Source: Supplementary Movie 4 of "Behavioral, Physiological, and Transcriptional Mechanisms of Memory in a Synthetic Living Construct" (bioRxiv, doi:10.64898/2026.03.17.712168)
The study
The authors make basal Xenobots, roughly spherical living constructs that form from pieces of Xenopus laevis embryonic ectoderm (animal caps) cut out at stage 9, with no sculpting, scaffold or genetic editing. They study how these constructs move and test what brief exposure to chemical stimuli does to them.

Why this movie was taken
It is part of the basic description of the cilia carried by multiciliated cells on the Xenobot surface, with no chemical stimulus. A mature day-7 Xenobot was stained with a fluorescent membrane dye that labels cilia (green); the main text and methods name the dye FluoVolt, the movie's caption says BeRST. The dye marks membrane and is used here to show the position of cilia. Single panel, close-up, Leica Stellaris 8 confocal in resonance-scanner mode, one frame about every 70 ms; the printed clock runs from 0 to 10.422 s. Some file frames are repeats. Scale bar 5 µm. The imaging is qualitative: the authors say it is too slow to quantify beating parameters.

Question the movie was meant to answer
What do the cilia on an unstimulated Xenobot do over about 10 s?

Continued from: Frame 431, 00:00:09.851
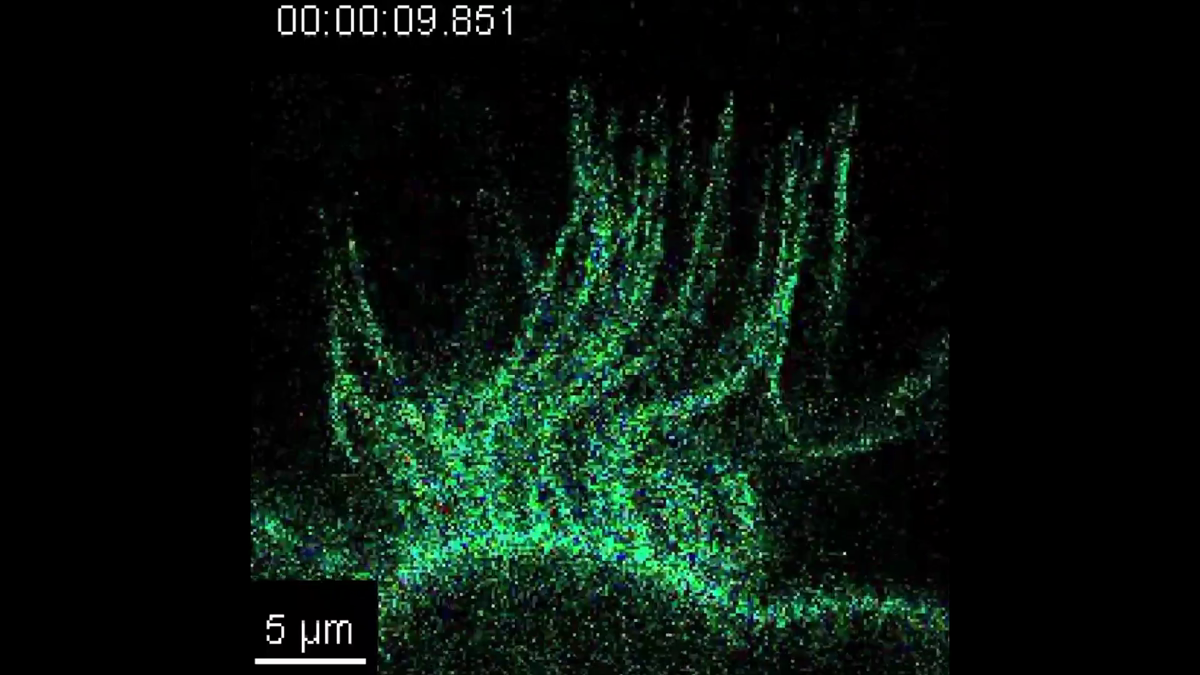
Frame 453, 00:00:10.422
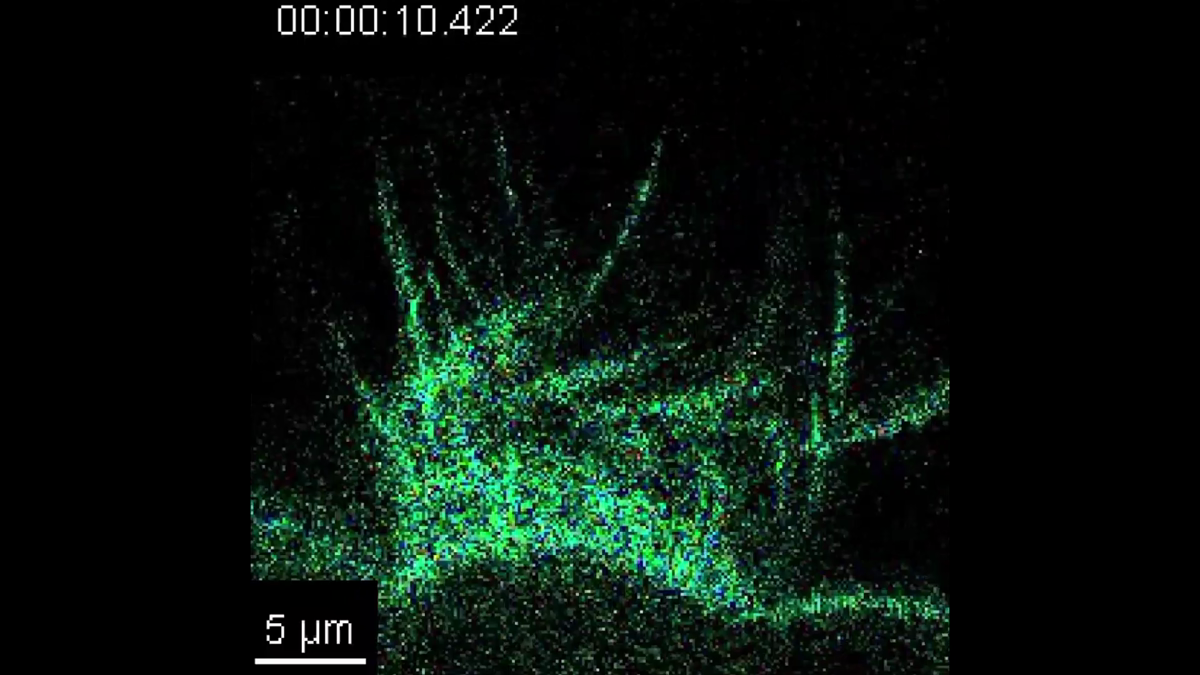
The cilia fold and re-extend once more, in the order expected for the start of a power stroke toward the bare neighbour. From the forward slant at 9.851 s, most fold by 9.995 s into shafts arching over an open pocket. At 10.207 s several long cilia rising from the dome's neighbour-side slope lean far back over the cell. In the next sample, at 10.350 s, a near-upright peak stands about 5 µm closer to the neighbour, tips about 22 µm above the dome. The backward lean returns about 0.43–0.5 s after 9.781 s. Repetition strengthens the probable stroke direction, but not against aliasing, which would repeat too.

The forward slant that should follow is not shown: the last image, read as 10.422 s, is the same picture that appeared about 0.1 s after the start, so the recording has looped and this pose is not a later state of the tuft.

The opposite flank stays out of step, standing tall as the centre folds at 9.995 s. Up to the loop, this unstimulated cell beats without a visible pause, probably through sustained dynein activity, with local rather than cell-wide coordination. Beat frequency and thrust remain unmeasured.

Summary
A multiciliated cell on the Xenobot surface carries a tuft of motile cilia. From other work, dyneins bend each axoneme in a power stroke and a recovery stroke, and basal bodies anchor it beneath the apical membrane. Here the dye-labelled cilia rearrange in every new sample for over 10 s while the apical dome stays put, so the motion is ciliary.

The cilia alternate between extended poses, with tips about 20–22 µm above the dome (1.381, 5.083, 8.500 s), and folded poses with bent shafts packed over it (4.868, 5.795, 9.068 s). From about 4.9 s, folds recur every 0.36–0.71 s, about 0.53 s on average, probably an undersampled faster beat; from 8.429 to 8.856 s the tuft instead stays extended. From about 7 s, hooks, shared slants (8.784, 9.851 s) and backward leans (9.781, 10.207 s) suggest a power stroke toward the bare neighbour. Neighbouring cilia often bend together, while the opposite flank is often out of step, as at 9.566 s.

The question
On an unstimulated Xenobot, the cilia beat without a visible pause over 10 s, so their motility needs no added chemical stimulus. They extend (4.513 s), fold (5.795 s) and slant together (8.784 s), while the cell surface holds still. Neighbours share curvature, but the tuft is not wholly synchronous.

The movie answers the question partly. It clearly shows sustained motility and its range of poses. At about 70 ms per frame, it cannot give beat frequency, establish stroke direction or show a metachronal wave, and pauses shorter than a frame would be missed. The printed clock is not locked to the images and lags them by about 0.3 s near the end, and the 10.422 s image is already a repeat from the start. Fluid flow and thrust are not shown, and one tuft cannot represent the whole Xenobot.

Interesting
1. *A loose half-second rhythm.* Extension of the whole tuft fluctuates most strongly near 2 Hz, more than shuffled samples would; the rhythm is clearest on the neighbour side and not distinguishable from chance on the opposite flank. Sampled at 14 Hz, it could reflect a beat near 12, 16, 26 or 30 Hz (one model of Xenopus multiciliated cells assumes 25 Hz, PMC12019409), or a real slow beat. I am fairly confident of the recurrence, not its cause. Imaging the same tuft at 500 frames per second or more would decide.

2. *A possible stroke direction.* Backward lean, upright pose and forward slant suggest aligned basal bodies driving fluid toward the bare neighbour. Over the whole movie, tip shifts between samples favour that side only slightly, and aliasing can reverse apparent travel, so confidence is low to moderate. Tracer beads with fast imaging would test it, as would labelling basal feet, which point along the effective stroke, and rootlets, which point opposite (PMC4741028).

3. *An opposite flank out of step.* It stands tall while the centre folds (4.726, 7.717, 9.566 s) and splays outward, shorter, as others slant forward (9.851 s). Over the whole movie its extension is only weakly and negatively related to the centre's. This could mean a phase gradient within one cell, as metachronal beating along the stroke would give (PMC9018822), or a second cell's cilia. Confidence is moderate for the mismatch, low for its cause. Mosaic membrane labelling would assign cilia to cells; fast volumetric imaging would map phase.

